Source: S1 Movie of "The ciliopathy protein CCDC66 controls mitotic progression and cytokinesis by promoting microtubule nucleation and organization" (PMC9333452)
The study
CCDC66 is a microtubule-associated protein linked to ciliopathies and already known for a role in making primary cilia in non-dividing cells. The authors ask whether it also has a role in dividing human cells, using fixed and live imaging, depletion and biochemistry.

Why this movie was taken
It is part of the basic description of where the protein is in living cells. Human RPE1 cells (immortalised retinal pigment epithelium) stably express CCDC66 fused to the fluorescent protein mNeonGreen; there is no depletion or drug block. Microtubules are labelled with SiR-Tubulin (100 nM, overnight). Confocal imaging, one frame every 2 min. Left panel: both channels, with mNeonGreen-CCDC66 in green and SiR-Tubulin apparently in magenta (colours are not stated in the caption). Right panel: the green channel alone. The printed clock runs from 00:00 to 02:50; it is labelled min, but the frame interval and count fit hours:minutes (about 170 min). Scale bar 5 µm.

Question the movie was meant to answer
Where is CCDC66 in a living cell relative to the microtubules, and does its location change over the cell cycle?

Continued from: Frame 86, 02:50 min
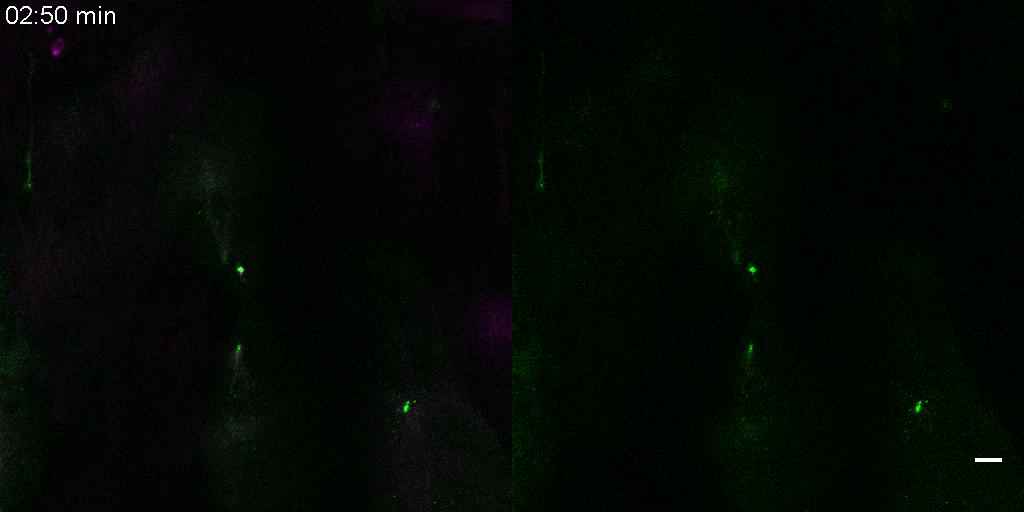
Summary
Human cells rebuild their microtubules each cycle: long interphase arrays give way to a bipolar spindle, then a central spindle and an intercellular bridge. The CCDC66-expressing cell started with a compact spindle, rotated it by about 25° in two steps (00:00-00:06), and entered anaphase at 00:16-00:18. Its poles moved from about 12.5 to 20 µm apart by 00:22, and a furrow, presumably actomyosin-driven, squeezed the midzone into a dense bundle by 00:24. The centrosomes moved back toward the bridge by 00:38 as the daughters respread. The daughters then shifted from side by side to end to end, bending, straightening and stretching the bridge. Its microtubules parted on one side at about 02:14 and on the other at about 02:34, leaving a probable midbody remnant. Abscission is inferred, because membrane is unlabelled, as is chromosome segregation. A neighbour without detectable fusion protein, its centrosomes already separate at the start, entered mitosis around 00:20, reached anaphase by 01:08 and also formed a bridge.

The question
The movie answers this clearly for the main sites. In interphase, CCDC66 forms a focus, probably the centrosome, among satellite-like granules (neighbour, 00:00 and 00:22). In mitosis it marks both spindle poles, with weak fibre signal and a large diffuse pool (00:00-00:18). It appears faintly on the central spindle at 00:22, is enriched there by 00:24, then stays on the bridge (00:56, 02:02) and on the remnant and a cut end (02:50). The answer is partial elsewhere: one expressing cell was followed from a formed spindle onward, without centrosome, satellite or midbody markers. A U2OS cell in the paper's second movie shows the same order, from poles to bridge. Dimming and focal drift limit late intensity comparisons, and localisation does not show function.

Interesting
1. CCDC66 splits into two accumulations about 2 µm apart on the stretched bridge (from 01:52), before severing, and tubulin also drops in the gap. The bridge later parts at this gap, and the bright knob above it becomes the remnant. The gap is therefore more likely the thinning first cut site beside the midbody than the midbody core itself. Moderate confidence; super-resolution imaging with MKLP1 or CEP55 and CHMP4B would test this.

2. The bridge parts in two steps about 20 min apart, and CCDC66 stays on the remnant and caps the retreating lower arm. It could stabilise or bundle the severed ends, or simply remain bound. The sequence is fairly secure, the role speculative. Imaging membrane with ESCRT-III (CHMP4B), and measuring separation and abscission timing after CCDC66 depletion, would test it.

3. A neighbour carries a CCDC66-rich filament with little SiR-Tubulin signal, about 34 µm long including its faint part. Its lower end hooks at 01:30-01:32, after which it spans nearer 27 µm, and it is still present at 02:50. It could be a thin microtubule bundle, an old bridge whose end came free or an overexpression effect. Low confidence; staining for tubulin, acetylated tubulin and actin, nocodazole treatment and imaging endogenous CCDC66 would discriminate.

